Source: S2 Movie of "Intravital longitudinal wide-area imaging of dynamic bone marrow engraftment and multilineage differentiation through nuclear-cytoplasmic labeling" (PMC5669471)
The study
The authors transplant c-kit+ bone marrow cells from double-transgenic donor mice into sub-lethally irradiated (6 Gy) wild-type C57BL/6 mice, then image the marrow inside the skull bone (calvaria) of the living, anaesthetised recipients with a laser-scanning confocal microscope to follow the donor cells.

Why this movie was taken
It is one of two time-lapse movies used to watch individual donor cells 3 days after transplantation. Donor cells carry H2B-GFP (green, nucleus only) and actin-DsRed (red, cytoplasm and nucleus). Blue is the vessel label, an injected far-red anti-CD31 antibody that marks endothelial cells; the colour key is given for the paper's figures and assumed to be the same here. Overlapping colours can look pink, purple or whitish. Single panel, one field; one frame every 6 min for about 5 h, with the clock in hours:minutes. White arrowheads were added by the authors to point out events. Scale bar 50 µm.

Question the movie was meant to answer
What do individual transplanted cells and their nuclei do over about 5 hours in the recipient's marrow?

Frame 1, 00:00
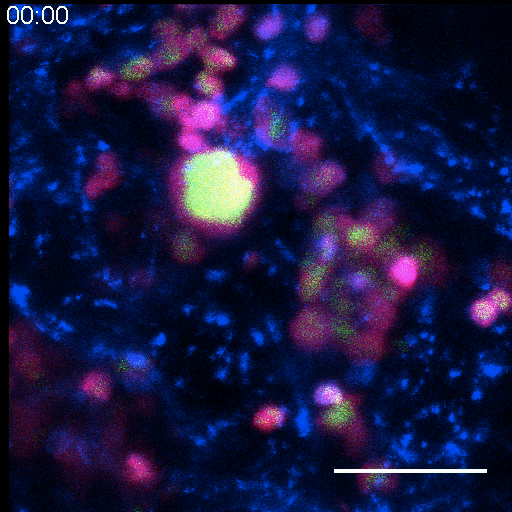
The cells here are donor blood progenitors rebuilding marrow that 6 Gy irradiation has depleted three days earlier. In normal marrow, c-kit+ stem and progenitor cells divide and differentiate among thin-walled sinusoids, which also let mature cells and platelets into the blood. H2B-GFP sits in chromatin, so it reports nuclear shape, DNA content and division; actin-DsRed outlines the cell body. The movie can therefore ask whether individual donor cells move, divide, mature or die.

Donor cells have already settled and probably begun to expand: most are round, about 10 µm across, and sit in loose clusters, one of them a rosette-like group of a dozen or so. Their H2B-GFP varies from clear to barely detectable, perhaps through reporter dilution, silencing or depth.

One cell stands apart. Its intensely H2B-GFP-positive nucleus is over 20 µm wide with an indented, lobed outline, inside a thin rim of DsRed cytoplasm. That size and shape suggest a polyploid megakaryocyte, probably grown from a committed donor progenitor, although tightly packed nuclei or a cell fusion cannot be excluded from one optical plane.

CD31 is patchy rather than tracing continuous vessels, consistent with radiation-damaged sinusoids, but uneven antibody labelling could look similar. Some donor cells overlap the signal; certain blood cells also carry CD31.

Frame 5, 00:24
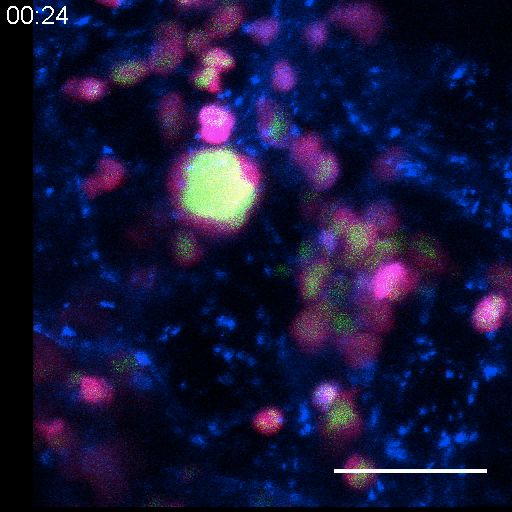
Donor cells are splitting into two behaviours: the clusters mostly stay put, while a few DsRed-bright cells crawl and reshape within minutes. My earlier "settled" therefore applies only to some of them. Next to the giant cell, a bright cell and the neighbouring lobe flattened against it draw together into one compact body by 00:24. That is probably a motile cell pulling in its rear, though two cells overlapping is possible. Another shifts about 6 µm inward along the rosette's edge. Near the right-hand vessel fragments, a cell shows a long, curved tail only at 00:18, perhaps a trailing process later retracted or a second cell passing by. Such rapid shape change implies actin-driven amoeboid crawling, as in maturing myeloid cells elsewhere, but no marker identifies these cells.

The giant cell keeps its place, DsRed rim and lobed chromatin. This steadiness modestly favours one polyploid nucleus over a loose cell cluster. I see no clear division; cells that vanish may simply have left the optical plane.

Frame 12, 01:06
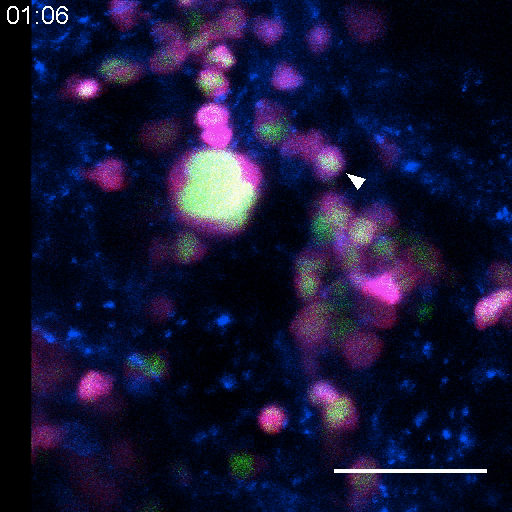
Donor cells keep reshuffling around a stationary giant cell, while the arrowed cell appears to prepare for division. It rounds up, and its H2B-GFP gathers into one bar about 8 µm long and 6 µm wide that turns between 00:48 and 01:06; its peak signal is about half as strong again as at 00:24. Chromosomes compacting into a metaphase plate seen nearly edge-on would look like this, though a rise into focus could add brightness.

The motile cells move at leukocyte-like speeds. A faintly nucleated, DsRed-positive cell enters the plane near the left-hand vessel fragments, covers about 14 µm between 00:48 and 00:54, then slows, rounds and dims, probably moving deeper. Nearby, an H2B-GFP nucleus slides more slowly past a CD31-positive patch, ending on its other side; crawling along or across a sinusoid wall and simple overlap both fit. In the rosette, the DsRed-bright cell sharpens into a wedge, as a polarising, actin-driven cell would.

Beside the giant cell, the compact body becomes two rounded lobes again, so two touching cells now seem likelier than my retracting rear. Above them, an irregular H2B-GFP-positive group resolves into two round cells without visible mitotic chromosomes, so separation need not mean division. The giant cell's lobed chromatin persists.

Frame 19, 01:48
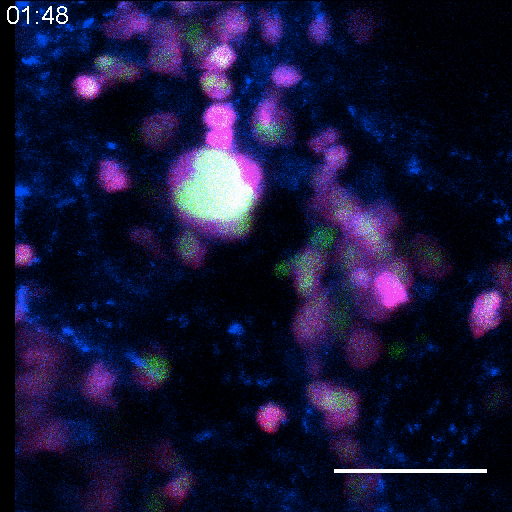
A donor cell divides, the first clear sign that the graft is expanding here. Between 01:06 and 01:12 the arrowed cell's single H2B-GFP bar is replaced by two parallel, near-equal bars about 8 µm apart, each with DsRed around it. They lie across the line along which they separate, and stand about 9 µm apart by 01:18. Two matched chromatin masses leaving a plate at right angles, within 6 minutes, fit anaphase and early cytokinesis far better than apoptotic fragmentation or a second cell entering the plane. Over the next half hour their H2B-GFP dims and spreads, as expected when daughter chromatin decondenses, though focus may contribute. The upper daughter can be followed to 01:48; the lower one is insecure after about 01:30, when it blends with neighbouring DsRed-positive cells.

Toward the left, CD31 fragments now read as a nearly continuous line, probably a sinusoid wall. The H2B-GFP nucleus stays at its end, suggesting adhesion rather than passing through. A neighbouring DsRed cell extends to the wall by 01:24, then withdraws and dims: probing without visible crossing.

The giant cell does not divide; its upper lobe narrows, through nuclear reshaping or a focal shift.

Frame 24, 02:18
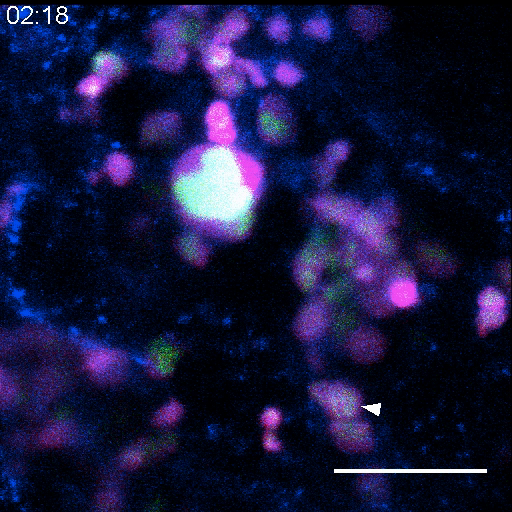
Donor cells are mostly probing in place over this half hour rather than travelling, and I see no convincing new division. The newly arrowed cell meets a neighbour below it, and by 02:18 the two touch. The lower cell was already there, fainter, at 01:48, so approach or a shift into focus fits better than birth of a daughter. The upper cell's H2B-GFP becomes less distinct, without a condensed plate or paired chromatin masses.

Left of the giant cell, a DsRed-positive cell extends a tapered process by 01:54, largely withdraws it, then puts out a smaller one. A small isolated cell projects in changing directions and ends as two beads about 8 µm apart; a swollen protrusion, fragmentation or a second cell are all possible. The rosette's wedge-shaped cell rounds up by 02:18, so its polarity was reversible, as expected of actin-driven shape change.

CD31 now curves farther up the left side, strengthening the sinusoid-wall reading. A DsRed-positive cell again reaches that wall, without visible crossing. The giant cell holds position.

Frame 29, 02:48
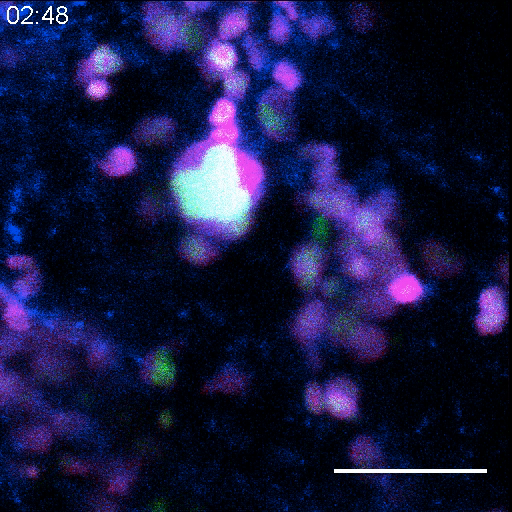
A donor cell now probably squeezes through the sinusoid wall, going beyond the probing seen earlier. At 02:24 a DsRed-positive cell below the CD31 line sends a thin process across it. By 02:30 most of the body lies beyond, joined by a narrow waist to a bright knob at the wall, and by 02:36 a comet-shaped cell, probably the same one, is roughly 20 µm farther along. This front-first, hourglass passage is typical of actin-driven transendothelial migration in other leukocytes. A fainter cell stays where it began, so two overlapping cells remain possible. At 02:48 another looped cell straddles the wall, perhaps a second crossing. The lumen side is unclear, so I cannot call this entry or exit.

The arrowed cell separates from its lower neighbour and probably divides. By 02:30 its broad nucleus has given way to a compact H2B-GFP bar at one edge and a weaker mass at the opposite edge, about 8 µm away, with DsRed cytoplasm between them, as in anaphase. The unequal brightness may mean one set of chromosomes lies out of focus, and by 02:42 only one mass is clear, so this is less secure than the earlier division. The small body beside it at 02:48 was already there at 01:54, so it is a neighbour rather than a daughter. The giant cell holds its place.

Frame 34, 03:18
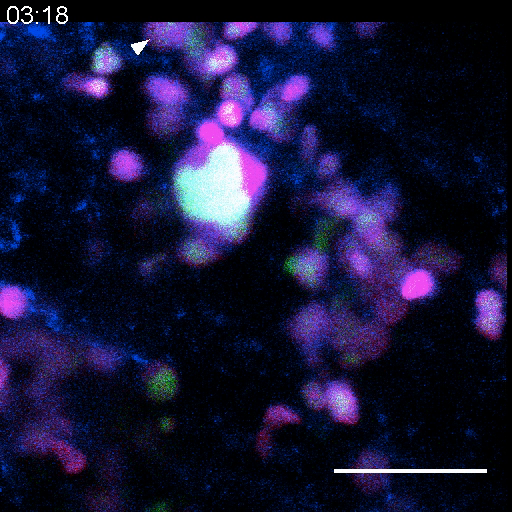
Donor cells move around the giant cell while it holds position and keeps its lobed chromatin. The two touching bodies at its upper edge now separate. The lower one lengthens along the DsRed rim by 03:12 and rounds up about 5 µm to the side by 03:18. This supports independent crawling cells over my retracting-rear idea and argues against a lengthening megakaryocyte process.

A donor cell between the two left-hand groups and the lower pair crawls about 20 µm over the half hour and bends into a hook, consistent with amoeboid migration. At the rosette's edge, a thin strand at 02:54 becomes two small bodies by 03:00. Cells leaving, division or fragmentation all fit, since no mitotic chromatin is resolved.

My possible second crossing is not confirmed: the looped part disappears and a rounded DsRed cell remains at the sinusoid wall. Another cell lies on the wall at 02:54, with an elongated body beyond it at 03:00, but their identity is uncertain. The newly arrowed cell shows no clear division.

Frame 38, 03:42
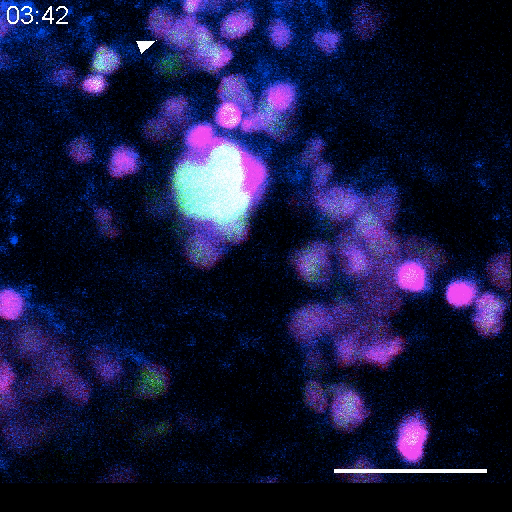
Highly motile donor cells now sweep past a steadier rosette, and the giant cell briefly pushes out its own cytoplasm. At 03:30 a blunt, DsRed-filled bulge without H2B-GFP extends about 3.5 µm beyond its side, while the nucleus stays put; by 03:36 it is gone. A short-lived protrusion fits a megakaryocyte, whose extensions can advance and retract within minutes (PMC6211653), but a small cell passing against it is possible, and no vessel entry is shown.

A DsRed-bright, elongated cell appears beside the rosette at 03:30; by 03:36 a two-lobed cell lies about 24 µm farther down and, by 03:42, another 13 µm on. If this is one cell, it moves 2–4 µm/min, typical of leukocyte amoeboid crawling. By 03:36 a second bright, round cell sits beside the one at the rosette's edge. Division is unlikely: the resident neither shifts nor shrinks, and the newcomer is about as large. The 03:30 cell could be either newcomer.

The hooked cell rounds up by 03:24, then fades. The arrowed cell probably divides: H2B-GFP gathers into a band at its lower margin at 03:24–03:30, and by 03:36 two nuclei lie about 8 µm apart where one broad nucleus had been. The rest of the cell was cut off by the field edge at 03:24–03:30, so the chromosomes' separation is not seen. The H2B-GFP nucleus stays at the sinusoid wall.

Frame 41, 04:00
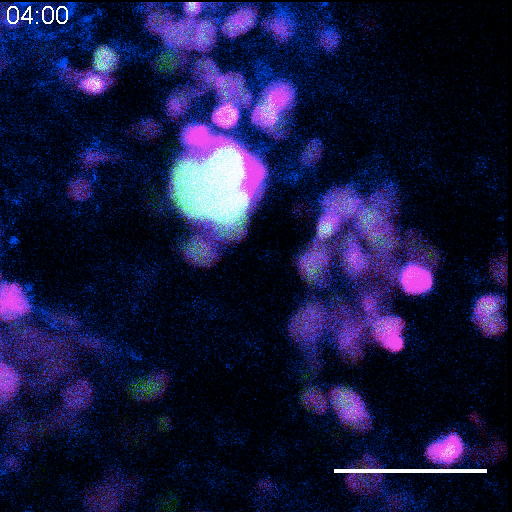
Donor cells keep patrolling and reshaping, with little net change in the giant cell. The fast cell below the rosette stalls and rounds up at 03:48, then moves about 12 µm in a new direction by 04:00 and elongates again. This stop, turn and repolarise sequence is typical of amoeboid leukocyte crawling.

The bright newcomer beside the rosette's edge drifts against a two-lobed neighbour by 03:48, then is gone from there by 04:00 while the resident cell stays. That supports a visiting cell rather than a daughter. At the rosette's lower margin, a DsRed-positive cell goes from elongated to forked, to round, to knobbed, probably by actin-driven protrusion.

Left of the giant cell, a round cell stretches into a beaded strand about 15 µm long by 03:54, leaving only faint pieces in the plane. Squeezing through a gap, fragmentation or cell overlap all fit.

The group arrowed until 03:42 bends and loosens. Two H2B-GFP nuclei remain 6–8 µm apart at 03:48 and 03:54 where one broad nucleus was before, which supports a completed division, although crowding keeps the pairing provisional. The H2B-GFP nucleus near the sinusoid wall elongates but barely moves.

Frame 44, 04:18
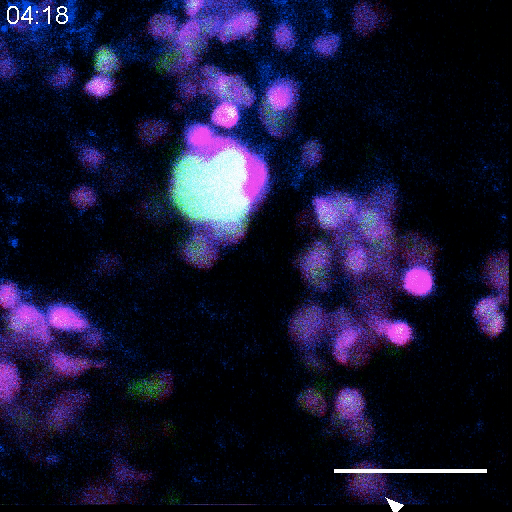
Donor cells are now gathering along the left-hand sinusoid wall. At 04:00 one DsRed-bright body sits at the CD31 line; a beaded extension lies below it at 04:06, two rounded bodies touch by 04:12, and by 04:18 several wedge-shaped or tapered cells line the same side. If the leading one is the original cell, it crawled about 19 µm at roughly 1 µm/min. Adhesion-guided crawling along endothelium is likely, though cells rising into focus could add to the count, and none visibly crosses.

Below the rosette, the fast cell appears to cover another 23 µm by 04:06, overlapping a faint resident cell, and is gone by 04:12. The resident, newly arrowed at 04:18, shows no clear division yet. A cell at the rosette's margin changes from knobbed to elongated to tailed, again suggesting actin-driven polarity.

The H2B-GFP nucleus near the wall stays put, reinforcing adhesion, and the giant cell keeps its lobed chromatin.

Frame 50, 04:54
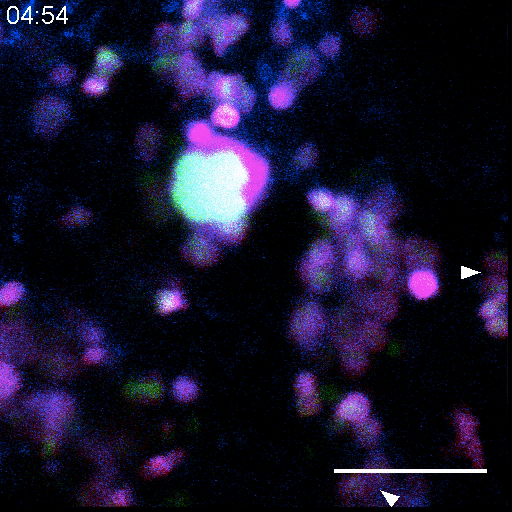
A donor cell at the right edge divides, the clearest mitosis of the movie. Newly arrowed at 04:24, its H2B-GFP tightens into a straight bar across the cell by 04:36, holds there at 04:42, and is replaced at 04:48 by two parallel bars about 9.5 µm apart, then about 11 µm at 04:54. That is a metaphase plate seen edge-on followed by anaphase, with daughter cell bodies forming around each set. The lower arrowed cell probably divides too: between 04:30 and 04:36 its diffuse nucleus gives way to one compact H2B-GFP mass and a fainter one about 11 µm away in two DsRed lobes, which persist to 04:54. The second mass is partly hidden, so this one is less certain.

Cells gather at the left-hand sinusoid wall only briefly, which corrects my impression of a build-up. The DsRed-bright lead cell crawls away past the end of the CD31 line in a stop-and-go run of about 45 µm, stopping beside the long-resident H2B-GFP nucleus by 04:48, as in leukocyte amoeboid migration. The cells left behind stretch, compact and dim, with no clear crossing.

A compact, H2B-GFP-bright cell left of centre appears only at 04:54: condensed chromatin or entry into the plane both fit. The giant cell's upper notch flattens, through nuclear reshaping or a focal shift. It has neither travelled nor divided, consistent with a megakaryocyte.

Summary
The donor graft is a mixed population rebuilding irradiated marrow: cells divide, crawl, reshape or hold position. Two divisions are clear. Between 01:06 and 01:12 a plate-like H2B-GFP bar gives two matched bars about 8 µm apart, and at 04:36–04:48 a metaphase plate at the right edge splits into two parallel bars. Three more are probable: 02:24–02:30, 03:24–03:36 and 04:30–04:36.

A rosette-like cluster persists while its members rearrange. A giant cell stays in place, with intensely H2B-GFP-positive, lobed chromatin about 24 µm wide inside a DsRed rim; it is probably a polyploid megakaryocyte. Its nucleus becomes more indented until about 03:30, then smoother, and at 03:30 its cytoplasm briefly bulges.

Smaller cells extend and withdraw processes, round up and turn, as amoeboid leukocytes do elsewhere. Probable single-cell tracks reach 2–4 µm/min (03:30–04:06), and a stop-and-go run covers about 45 µm by 04:48. At 02:24–02:36, a cell probably squeezes across a CD31-positive sinusoid wall, direction unknown. CD31 patches fade mainly over the first two hours, while the vessel-label signal inside all donor cells rises relative to DsRed, as also happens in the companion movie. Overlap is therefore poor evidence for CD31 on donor cells, and fading is not evidence of vessel loss.

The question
Individual donor cells divide, crawl, change shape and contact vessels within 5 hours; the giant cell's nucleus changes outline without dividing. Division is secure at 01:06–01:12 and 04:36–04:54, where chromatin aligns and then separates at right angles. The other arrowed cells are less secure because one chromatin mass is faint, out of focus, partly hidden or beyond the field edge. The authors' white arrows mark proliferation in their companion movie, which agrees with this reading of the arrowheads. Motility is clear as behaviour, although individual tracks are provisional (03:30–04:18 and 04:00–04:48). One optical plane and 6-minute steps leave later lineage, fusion, death and most disappearances unresolved.

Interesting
1. A probable donor megakaryocyte exists by day 3 and briefly protrudes at 03:30. The graft may contain committed progenitors that mature quickly, helping early platelet recovery. In other mouse marrow, megakaryocytes enter sinusoids mostly as broad protrusions, and extensions advance and retract within minutes (PMC6211653); entry into a vessel is not shown here. Confidence in identity is moderate, because fusion or clustered nuclei remain possible. Z-stacks with CD41/CD42, DNA staining and a vessel-lumen dye would test identity, ploidy and the protrusion; mixing two differently coloured donors would detect donor–donor fusion.

2. Small DsRed-bright cells touch the giant cell's upper edge for much of the movie, with changing arrangement. They could be leukocytes adhering to a megakaryocyte, or neighbours confined by space. Neutrophils elsewhere tether to megakaryocytes before entering them (emperipolesis, PMC6494422), but entry is not shown. Confidence in contact is moderate, in function low. Volumetric imaging with membrane and neutrophil labels would separate these.

3. A cell with H2B-GFP strong relative to its DsRed stays near the sinusoid wall for hours, elongating by 04:00, while DsRed-bright cells move past. It may be a more slowly dividing or vessel-adherent cell type, but reporter silencing or depth could mimic this. Confidence is low to moderate. Lineage markers, inducible H2B-GFP dilution and integrin blockade would test this.

